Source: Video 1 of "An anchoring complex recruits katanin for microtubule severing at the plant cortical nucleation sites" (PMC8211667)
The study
The authors film fluorescently tagged proteins in living Arabidopsis thaliana cells, in wild type and mutants, to study how the proteins Msd1 and Wdr8 relate to microtubule behaviour. Plant cells lack centrosomes; in interphase, new (daughter) microtubules mostly start from the sides of existing (mother) ones.

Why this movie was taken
It is part of the first description of where Msd1 is found in a wild-type cell. It shows the cortex of an interphase cotyledon pavement cell. Magenta is Msd1a-GFP, expressed from its native promoter; green is microtubules, labelled with mCherry-TUB6 (a tubulin). Single panel, confocal, one image every 2 s; the printed clock runs from -24 s to 130 s, with zero set by the authors at a reference event. Scale bar 2 µm. Added marks: arrowheads point to a site of interest (open: Msd1a-GFP absent; filled: present); triangles mark daughter microtubule ends (yellow: plus; white: minus).

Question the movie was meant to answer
Where and when is Msd1a-GFP signal seen relative to the cortical microtubules and their behaviour?

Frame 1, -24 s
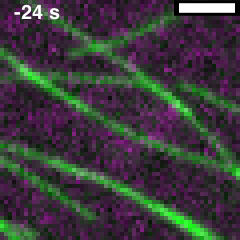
Just beneath the plasma membrane of this non-dividing pavement cell, microtubules form a cortical array that, in plants generally, guides cellulose deposition and so cell shape. With no centrosome, the cell scatters its nucleation sites. Work in other plant cells shows γ-tubulin ring complexes, largely recruited by augmin, docking on the sides of mother microtubules and starting daughters that branch at roughly 40° or run parallel. The daughter's plus end grows outward while its minus end stays at the nucleation site, often until katanin severs it free. In fission yeast and human cells, Msd1 and Wdr8 relatives help tether minus ends to organizing centres, so Msd1a could act at these sites. The movie tests whether, and at what stage, it appears there.

At -24 s the array is already established: mCherry-TUB6 marks several roughly parallel microtubules, with a few oblique ones meeting or crossing them. Brighter stretches probably hold overlapping or bundled polymers, and one still frame cannot separate branches from crossovers or show which ends are growing. Msd1a-GFP neither coats the lattice nor forms a clearly distinct spot on it. Its weak, grainy signal, with a slightly stronger haze between two microtubules, probably reflects a cytoplasmic pool plus detector noise.

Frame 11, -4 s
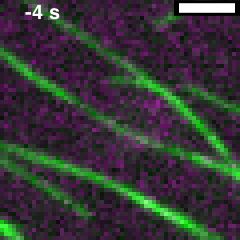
The array is turning over quickly, although the cell keeps its overall pattern. The oblique microtubule retracts through its crossover by over 3 µm, and the one meeting the upper mother from the side loses over 2 µm. Both shorten at roughly 15 to 20 µm/min, consistent with plus ends depolymerising after catastrophe. Both then nearly stop around -10 s, and a short stub stays against the mother, possibly held at its minus end or merely paused.

Meanwhile, the brighter mCherry-TUB6 stretch on that mother advances nearly 2 µm toward the convergence, about 5 µm/min, a typical plus-end growth rate. This supports the earlier bundling idea: a second microtubule is probably polymerising along the first.

Msd1a-GFP follows none of these ends. Its haze persists between the two mothers without resolving into a lasting spot on the lattice, so growth and shrinkage alone do not visibly recruit it here.

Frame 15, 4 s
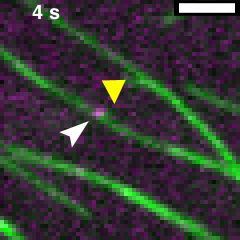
Msd1a has now gathered at one point on the side of a mother microtubule, and a daughter appears to be starting there. A faint Msd1a-GFP signal is already at this point at -2 s, too weak on its own to call. At 0 s it becomes a compact, bright spot on the middle mother, away from any visible end, and it stays within about a pixel of that point through 4 s. The diffuse haze shifts across this mother and fades over the same seconds, so the spot is probably anchored to the lattice rather than drifting in the cytoplasm.

By 4 s the authors mark a daughter plus end beside the spot, but mCherry-TUB6 shows only a faint hint of polymer leaving the mother. Msd1a therefore becomes visible before a resolvable daughter, as expected if it arrives with, or soon after, a γ-tubulin complex. A daughter shorter than the resolution limit could already exist at 0 s, so the movie cannot show whether Msd1a precedes nucleation or helps trigger it.

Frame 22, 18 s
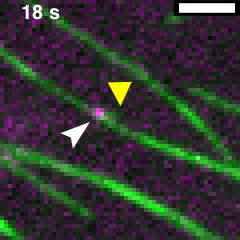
Msd1a stays fixed at the new nucleation site while the daughter barely elongates. The Msd1a-GFP spot remains within about a pixel of its starting point and, after a brief dip at 4 s, is about as strong at 18 s as when it first appeared. Most of the visible Msd1a therefore arrived within a few seconds, with little further build-up. The authors' plus-end mark moves only about 0.2 µm farther out, roughly 1 µm/min. mCherry-TUB6 shows just a faint shoulder beside the mother, so the daughter is probably still a short stub that has not yet reached steady growth. Because Msd1a does not move with this mark, it behaves as expected for a protein at the nucleation site or minus end, not a plus-end tracker.

Elsewhere on the same mother, a brighter mCherry-TUB6 stretch extends over 1 µm toward the spot, about 5 µm/min, probably another plus end growing along it. From about 14 s the upper mother loses its brighter stretch from both sides at once, one edge retreating from the old junction with the oblique polymer and the other from the convergence. Two overlapping microtubules are probably shortening toward each other. None of these ends recruits a lasting Msd1a spot.

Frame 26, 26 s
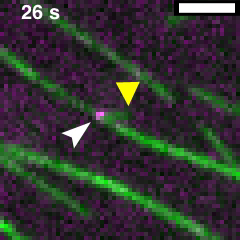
The daughter is now a distinct branch growing out of the Msd1a site. By 26 s mCherry-TUB6 shows a faint polymer about 1 µm long, leaving the mother at roughly 30°, a little below the usual branch angle of about 40° (PMC10095862). Its plus end advances only about 0.3 µm in 8 s, or 2 µm/min, so elongation is faster than before but still slow. The Msd1a-GFP spot stays at the base, so the growing distance separates it from the plus end and strengthens the case for the nucleation complex or minus end.

On the same mother, the brighter stretch advances almost 1 µm nearer the spot, consistent with another plus end growing along it.

The two shrinking ends on the upper mother now pass each other, at roughly 15 to 20 µm/min each, and the overlap becomes a gap between 22 and 24 s. The end nearer the convergence then holds still while the other keeps retracting. A gap made this way needs no cut, although severing cannot be excluded. No Msd1a spot marks either edge.

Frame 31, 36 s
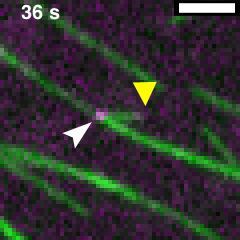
The daughter keeps polymerising away from an anchored Msd1a site. By 36 s mCherry-TUB6 shows a branch about 1.5 µm long, still at roughly 30° to the mother. Its marked plus end gains about 0.6 µm in 10 s, averaging 3 to 4 µm/min. Most of this is at 2 to 3 µm/min, with a larger final step that could be the start of faster growth or uncertainty in locating a faint tip. Msd1a-GFP remains at the base; a weak signal near the tip at 36 s lasts one frame and is probably noise.

The second plus end on the mother, growing toward the site, now reaches it. The Msd1a spot looks paler from 32 s, probably through added tubulin signal there and perhaps some Msd1a loss, but it is not displaced, supporting firm anchoring.

The upper microtubule's near end retracts another 0.7 µm or so while the gap's far edge stays put, again without an Msd1a spot.

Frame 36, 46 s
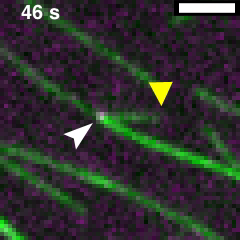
The daughter keeps extending from the anchored Msd1a site, but slowly and unevenly. By 46 s the mCherry-TUB6 branch is about 2 µm long, still faint and at roughly the same angle. Its marked plus end gains nearly 0.6 µm in 10 s, averaging 3 to 4 µm/min. Little net advance occurs between 38 and 44 s, possibly a brief pause, although the steps approach the pixel size. The faster growth hinted at 36 s has therefore not been sustained.

Msd1a-GFP stays at the base. Its signal is strong again at 38 to 40 s and pales by 46 s, so the earlier paling was not steady Msd1a loss; exchange, focus or noise could explain the fluctuation. No Msd1a spot persists at the plus end.

The second plus end on the mother, which had reached the site, shows no clear extension past it. It may have paused there, but this does not show that the nucleation complex blocks it.

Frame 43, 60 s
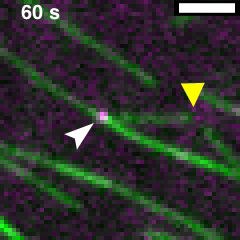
The daughter has moved from halting to sustained elongation while Msd1a remains at its origin. The mCherry-TUB6 branch lengthens from about 2 to just over 3 µm, and its marked plus end advances in every interval shown, averaging close to 5 µm/min. This matches the other growing plus ends in this cell, so the young polymer is probably now in ordinary plus-end growth, with no sign of catastrophe.

The Msd1a-GFP spot stays within about a pixel of the branch base and becomes strong again by 52 s, confirming that the earlier paling was not lasting loss. Msd1a therefore outlasts the start of nucleation and remains as the plus end moves away, probably on a complex still capping or anchoring the minus end.

From about 50 s a fainter Msd1a-GFP band also appears between the microtubules, running from the mother, about 3 µm beyond the site, up past the daughter's tip. It has no polymer along it, so it is probably cytoplasm or an organelle surface, and signal near the tip at 56 s cannot be read as plus-end tracking.

The second polymer's leading end is now creeping past the Msd1a site, by roughly 0.3 to 0.5 µm, far more slowly than it approached. Along the lower mother, another end extends nearly 1 µm without recruiting Msd1a.

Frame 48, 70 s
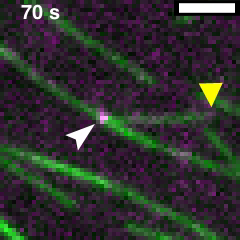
The daughter is still elongating while Msd1a stays at its origin, even as one of the polymers it sits beside is being lost. The marked plus end advances in every interval, gaining just over 0.6 µm in 10 s, or nearly 4 µm/min. The branch approaches 4 µm, and the Msd1a-GFP spot remains at its base.

On the mother, the bright mCherry-TUB6 stretch shortens from its far end toward the Msd1a site by roughly 3 µm, or 15 to 20 µm/min, and is about 2 µm short of it at 70 s. Fainter polymer remains beyond, so one of two overlapping microtubules is probably depolymerising after catastrophe at a plus end facing away from the site. The second polymer's other end, the one that grew in, still creeps slowly past the site.

The fainter Msd1a-GFP band still crosses the space between the mother and the daughter's tip. It is brightest where it meets the mother, about 3 µm beyond the site, with a peak at 68 s. This patch stays put as the shrinking end passes, so it does not track that end. Because it belongs to a band with no polymer along it, it is weak evidence for a second docked complex, and no daughter is visible there.

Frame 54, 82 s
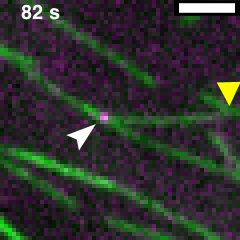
The Msd1a site outlives a neighbouring polymer and still holds the daughter's base. The overlapping microtubule keeps shortening, now nearer 12 µm/min. Its retreating end reaches the site at about 78 to 80 s and goes through it, lying roughly 0.3 µm past it at 82 s. A short brighter piece of mCherry-TUB6 remains there, where the two polymers still overlap.

Only one polymer was resolved at the site when Msd1a appeared, and the second grew in from the convergence later. The polymer that has just retreated, its end facing the opposite way, may therefore be the original mother, leaving the later arrival beneath the site. A shrinking minus end of the later polymer is the alternative. Either way, Msd1a-GFP does not move and does not stop the shrinkage, so it is probably held by the remaining polymer, the daughter's minus end or the cortex.

The daughter gains about 0.65 µm in 12 s, a steady 3 µm/min or so, to about 4.5 µm. Its plus end is now meeting another microtubule at a shallow angle. Such encounters often end in bundling in plant cells, but the outcome is not yet visible.

The fainter Msd1a band shifts along the array, and its patch on the mother fades after about 74 s, as expected for passing cytoplasm or an organelle rather than a docked complex. Another end, near the lower mother, grows about 0.8 µm without Msd1a.

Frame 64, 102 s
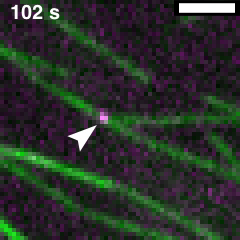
Msd1a stays at the branch base a full 100 s after it appeared, and the daughter is still attached there. The Msd1a-GFP spot has not moved and is strong at 102 s, while the mCherry-TUB6 branch still reaches the mother, so the minus end is probably still held and no severing or release has occurred.

The plus end advances about 0.2 µm by 86 s, then leaves the field. About 4.8 µm of daughter remains in view without retracting, but whether it bundles with or crosses the microtubule it met lies outside the view.

Behind the site, the shrinking polymer stops about 0.9 µm past it near 90 s, about where its overlap with the second polymer runs out. The remaining brighter piece then lengthens in both directions to over 1 µm by 102 s. This looks like a rescued plus end growing back toward Msd1a while the partner's end continues the other way. Msd1a is absent from this turning point.

Farther back along the mother, another polymer diverges at roughly 15 to 20° and grows about 1.3 µm in 20 s, near 4 µm/min. No Msd1a marks the divergence, so this is probably a bundled microtubule peeling away, though an undetected complex is possible. Below the lower mother, one end extends toward a facing, nearly stationary end and closes the gap by about 98 s, also without Msd1a.

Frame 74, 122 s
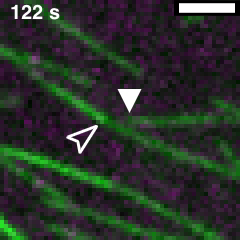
The daughter has come free of its birthplace, and Msd1a has left with that release. The Msd1a-GFP spot still holds the branch base at 120 s, perhaps dimmer than at 118 s, and mCherry-TUB6 still runs unbroken from the mother into the daughter, although the authors already mark a minus end beside the spot. By 122 s the spot is gone and the marked minus end lies about 0.9 µm out along the daughter. The mother continues unbroken through the site and stays in focus, so bleaching or defocus is an unlikely cause.

Both changes therefore fall within one 2 s interval. This fits severing near the base, probably by katanin, with the nucleation complex lost as the tether breaks. In katanin mutants daughters stay attached and γ-tubulin complexes stay at the site (PMC10095862); the enzyme is not labelled here. Losing most of 0.9 µm in 2 s is too much for typical slow minus-end shortening, so a cut slightly up the daughter or rapid early loss is possible. Whether Msd1a loss or detachment came first is unresolved. Msd1a evidently does not ride the freed minus end.

The regrowing brighter stretch on the mother slowly reaches the site by about 118 s, before Msd1a leaves. The peeling polymer grows almost another 1 µm. Weak Msd1a-GFP near its divergence at 122 s is probably noise.

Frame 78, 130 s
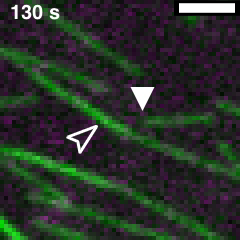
The freed daughter has now lost polymer at both ends, and Msd1a has not returned to its birthplace. The marked minus end recedes nearly 0.5 µm by 124 s, then stays put through 130 s, so early loss was quick and a pause followed. No Msd1a-GFP persists at this end or at the old site, supporting a link to the attached nucleation complex rather than to minus ends generally.

Between 128 and 130 s the daughter's far portion, about 1 µm, vanishes from view, leaving roughly 2.4 µm. Its plus end has probably shrunk back into the field after catastrophe. A cut where it meets the other microtubule is also possible, and the movie ends before this can be resolved.

The brighter mCherry-TUB6 stretch on the mother, which had already reached the site while Msd1a was present, now extends nearly 1 µm beyond it, at about 5 µm/min. That is faster than its approach. The complex's departure may have cleared its path, but one passage cannot show that. A bright Msd1a-GFP signal on the peeling polymer at 124 s lasts one frame.

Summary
This cell starts new microtubules at scattered sites on existing ones. From other work, γ-tubulin complexes dock on a mother, start a daughter and hold its minus end until katanin frees it (PMC10095862); none of those proteins is labelled here. Before 0 s the array grew and shrank without any lasting Msd1a spot on it. At 0 s Msd1a-GFP gathered at one point on a mother, quickly reaching its full level, and by 26 s a faint daughter branched from that point at about 30°. The daughter barely grew until 18 s, lengthened unevenly to about 2 µm by 46 s, then sustained about 3 to 5 µm/min, reaching about 4.5 µm by 82 s. Msd1a stayed at its base through 120 s. Meanwhile a second polymer grew in along the mother, and one of the two overlapping polymers shrank back through the site, stopped and regrew. By 122 s Msd1a had gone and the daughter was detached, probably severed. The freed minus end lost a little polymer quickly and then paused. By 130 s the far portion had also disappeared, probably after plus-end catastrophe.

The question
Msd1a-GFP is seen on the side of a mother microtubule, where a daughter starts. It appears at 0 s, before the branch is resolvable (18 and 26 s), stays at the base while the plus end grows away (46, 82, 102 and 120 s), and is absent once the daughter is detached (122 and 130 s). It does not persist on plus ends, the lattice or the freed minus end. In the companion wdr8 mutant movie a daughter branches and detaches with no lasting Msd1a spot, so a bright branch point alone does not produce the signal. The movie answers where and when clearly for this one event. It does not show how general the pattern is, whether Msd1a precedes true nucleation, whether its loss comes before or after detachment (both between 120 and 122 s), or whether it is needed for either.

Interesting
The daughter advanced only about 1 µm/min at first, but about 5 µm/min between 46 and 60 s. Young polymers may have a slow phase on the nucleation complex. Confidence is moderate, because the tip is faint. Faster imaging with EB1, in wild type and msd1 mutants, would test it.

An end growing at about 5 µm/min slowed sharply at the Msd1a site around 32 s, then crept past it at about 1 µm/min. A shrinking end went straight through the site at about 80 s, stopped about 0.9 µm beyond and regrew. It returned slowly to the site by about 118 s, and grew past it at about 5 µm/min after Msd1a left. The docked complex may slow growing ends without blocking shrinkage, but chance is possible and the polarity of these overlapping polymers is uncertain. Confidence is low. Counting growth speeds and pauses at γ-tubulin-marked sites, with EB1 giving polarity, would test it.

The polymer that shrank through the site may be the original mother, since only one was resolved there at 0 s. If so, Msd1a and the daughter's base were held afterwards by the later polymer or the cortex. Confidence is low to moderate; labelling individual polymers or their plus ends would show which was lost.

A weaker Msd1a patch sat on the mother from about 50 to 74 s without a visible daughter. It was the brightest part of a faint band with no polymer along it, so it is probably cytoplasm or an organelle passing rather than a docked complex. Confidence is moderate; co-imaging a γ-tubulin complex subunit and an organelle marker would decide.

